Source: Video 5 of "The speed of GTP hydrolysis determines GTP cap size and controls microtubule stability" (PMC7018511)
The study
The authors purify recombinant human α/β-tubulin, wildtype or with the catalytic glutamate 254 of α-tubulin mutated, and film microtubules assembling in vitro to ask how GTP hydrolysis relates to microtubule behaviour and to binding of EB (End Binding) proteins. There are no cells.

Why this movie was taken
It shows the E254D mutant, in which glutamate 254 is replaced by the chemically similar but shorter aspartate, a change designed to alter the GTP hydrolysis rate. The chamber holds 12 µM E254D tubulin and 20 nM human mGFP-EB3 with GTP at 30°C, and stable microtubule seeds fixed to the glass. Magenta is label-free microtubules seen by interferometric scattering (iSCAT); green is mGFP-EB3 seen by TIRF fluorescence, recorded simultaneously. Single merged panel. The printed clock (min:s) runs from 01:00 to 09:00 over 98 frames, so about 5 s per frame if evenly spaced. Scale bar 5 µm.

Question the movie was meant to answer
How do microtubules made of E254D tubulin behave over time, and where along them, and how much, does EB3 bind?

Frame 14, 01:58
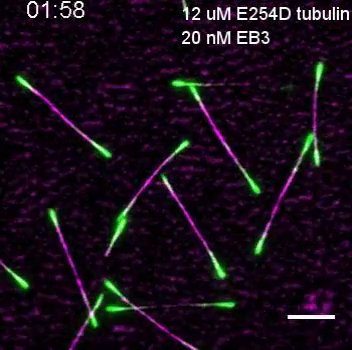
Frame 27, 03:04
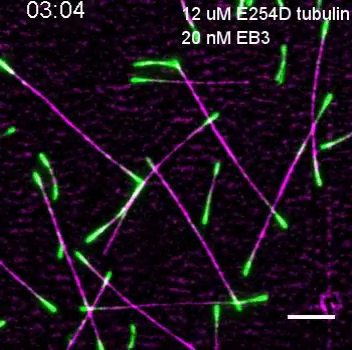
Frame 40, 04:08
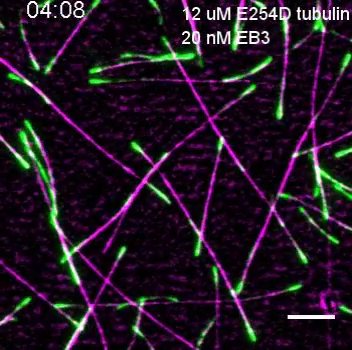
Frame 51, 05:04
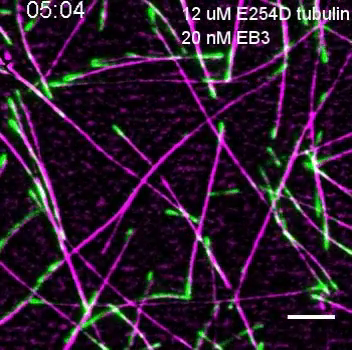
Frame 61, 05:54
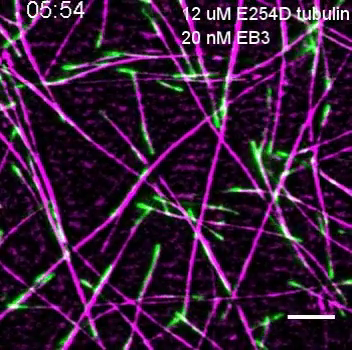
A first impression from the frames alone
Newcomers stay short and EB3-bright for minutes, so nucleation may be local rather than in bulk solution. Frames: from about 02:24 to beyond 05:18, newly appearing filaments are mostly only a few µm long and EB3-rich over much of their length. I see few arriving long with a bare middle. Inference: if they formed throughout the solution and landed at random later, the size at arrival should grow with time. At the observed end speeds, a filament formed near 02:00 and landing at 05:00 should be well over 10 µm long with EB3 only at its tips. The persistently young cohort suggests birth close to the glass or on existing polymer, or that long filaments are kept from landing. The notes assume solution nucleation without making this test.

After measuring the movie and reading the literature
Short new microtubules do not prove local birth
Most new microtubules that appear on the glass are short and EB3-rich, as reported, but a few long ones also appear suddenly and birth throughout the solution would also deliver mostly short ones, so this movie cannot show that they are born at the glass.

No available movie shows where a filament was born: there is no seed-free E254D control and no view above the TIRF layer. What can be tested is whether short arrivals argue against birth in solution, and they do not.

The core description holds. Of 18 hand-checked newcomers, 16 are under 5 µm when first seen and none exceeds 10 µm. Whether arrival length grows with time is unresolved. An automated set of 34 shows no trend (medians 1.3, 2.4, 1.5 µm; p = 0.55), in line with the first reader; the 18 hand-checked ones show a rise (Spearman 0.61, p = 0.007). The first set is biased short, since it drops or breaks long filaments; the second is small, unblinded and measured in mixed ways.

Long arrivals are rare but present. Four appear suddenly: about 6.5 µm at frame 47 and 5 µm at frame 54 inside the window, about 13 µm with new EB3 at both ends over frames 65-67, and a 6-7 µm line without visible EB3 at frame 87, where slip from a neighbour is possible. The last two lie after the reader's window.

The inference from size to birthplace fails as stated. If nucleation continues in the bulk and the surface captures what reaches it, most arrivals are young. With one measured growth rate and assumed diffusion, the predicted median is 2.6 µm at 65 s and 4.4 µm at 180 s; only an early burst gives uniformly long late arrivals.

The model is not fully met. Late medians are 1.5-2.1 µm against 3-4.4 µm predicted; about 1 of 13 late automated patches reaches 5 µm against roughly 32-45%; and a newcomer at frame 2 suggests an earlier onset, which would worsen the gap. Detection bias, accelerating nucleation, hindered landing or some local birth could each explain this. I lower solution birth as main source to about 70%.

Seen in its favour: at least 6 of 18 newcomers tumble, drift or slide before settling, and the one measured grows at both ends. The other 12 were not scored. A related γTuRC paper describes solution-born microtubules in these terms (PMC7280788), and the source paper attributes the extra nucleation to solution. Some spots do begin on existing filaments, and split comets can detach, so a local contribution stays open.

The observation is partly confirmed; the interpretation is not supported; the likely explanation is ordinary.

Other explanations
(1) Birth at or near the passivated glass as main source: ~13%. For: short first lengths, no trend in the automated set, shortfall from the bulk model. Against: at least 6 of 18 move freely before settling, long arrivals occur, surface passivated with PEG, Pluronic and casein. Mobile filaments could still have been born just above the glass.
(2) Birth on existing polymer or release of split comets as main source: ~12%; as a minor contributor ~25%. For: some spots first appear on magenta lines, e.g. (61,242) frame 23; the paper shows split E254D comets that detach (Fig. 3g). Against: some appear away from polymer in the imaged layer, e.g. (82,187) frame 19, (248,57) frame 21, (53,53) frame 29. The fraction on and off polymer was not counted, and landing on a filament cannot be told from birth there.
(3) A single early burst in solution: ~3%; contradicted by continuing short arrivals.
(4) Contributing, not exclusive: long filaments hindered from landing by crowding (~40%; would be the reader's own alternative), and detection bias toward short EB3-bright filaments (~60%; shown for V and E).

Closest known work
Nearest opened: PMC7280788 (matching passages read), human γTuRC nucleation. It states that a microtubule that nucleated in solution and then landed 'became suddenly visible as an already elongated microtubule, displaying two dynamic microtubule ends and often also diffusing along the surface'. Same: sudden appearance, two growing ends, diffusion. Differs: γTuRC surface and labelled wildtype tubulin, no length-against-time test in the passages read. Left as new: only the length-at-arrival counts for E254D and the comparison with a diffusion model, which is a check and not a finding.
PMC7018511 (source, opened): states solution nucleation without that test.
PMC7338055 and PMC6959992: search abstracts only, not opened; the latter concerns branching with augmin, TPX2 and γ-TuRC, none added here.

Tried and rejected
Automated list: 503 patches at all sizes, mostly tip growth; restricted to patches at least 4 px from earlier EB3 and viewed as crops. Skeleton lengths failed for fragmented or merged filaments (E; C at frame 24; S) and were not used. S, T, X and Y were measured but left out of the hand set because merging with neighbours or tip growth could not be excluded; S (5.8 µm, merged) and T (3.8 µm) would have added length. Two seed-microtubule kymographs were misplaced and discarded, as were H, N and F as speeds. First iSCAT scan found only frames 65-66 and short pieces near 84-87; the line scan ranked 87 and 65 top. Bundle slip is disfavoured for 65 (both end comets new) and open for 87. Video 4's apparent newcomer was a shrinking old microtubule.

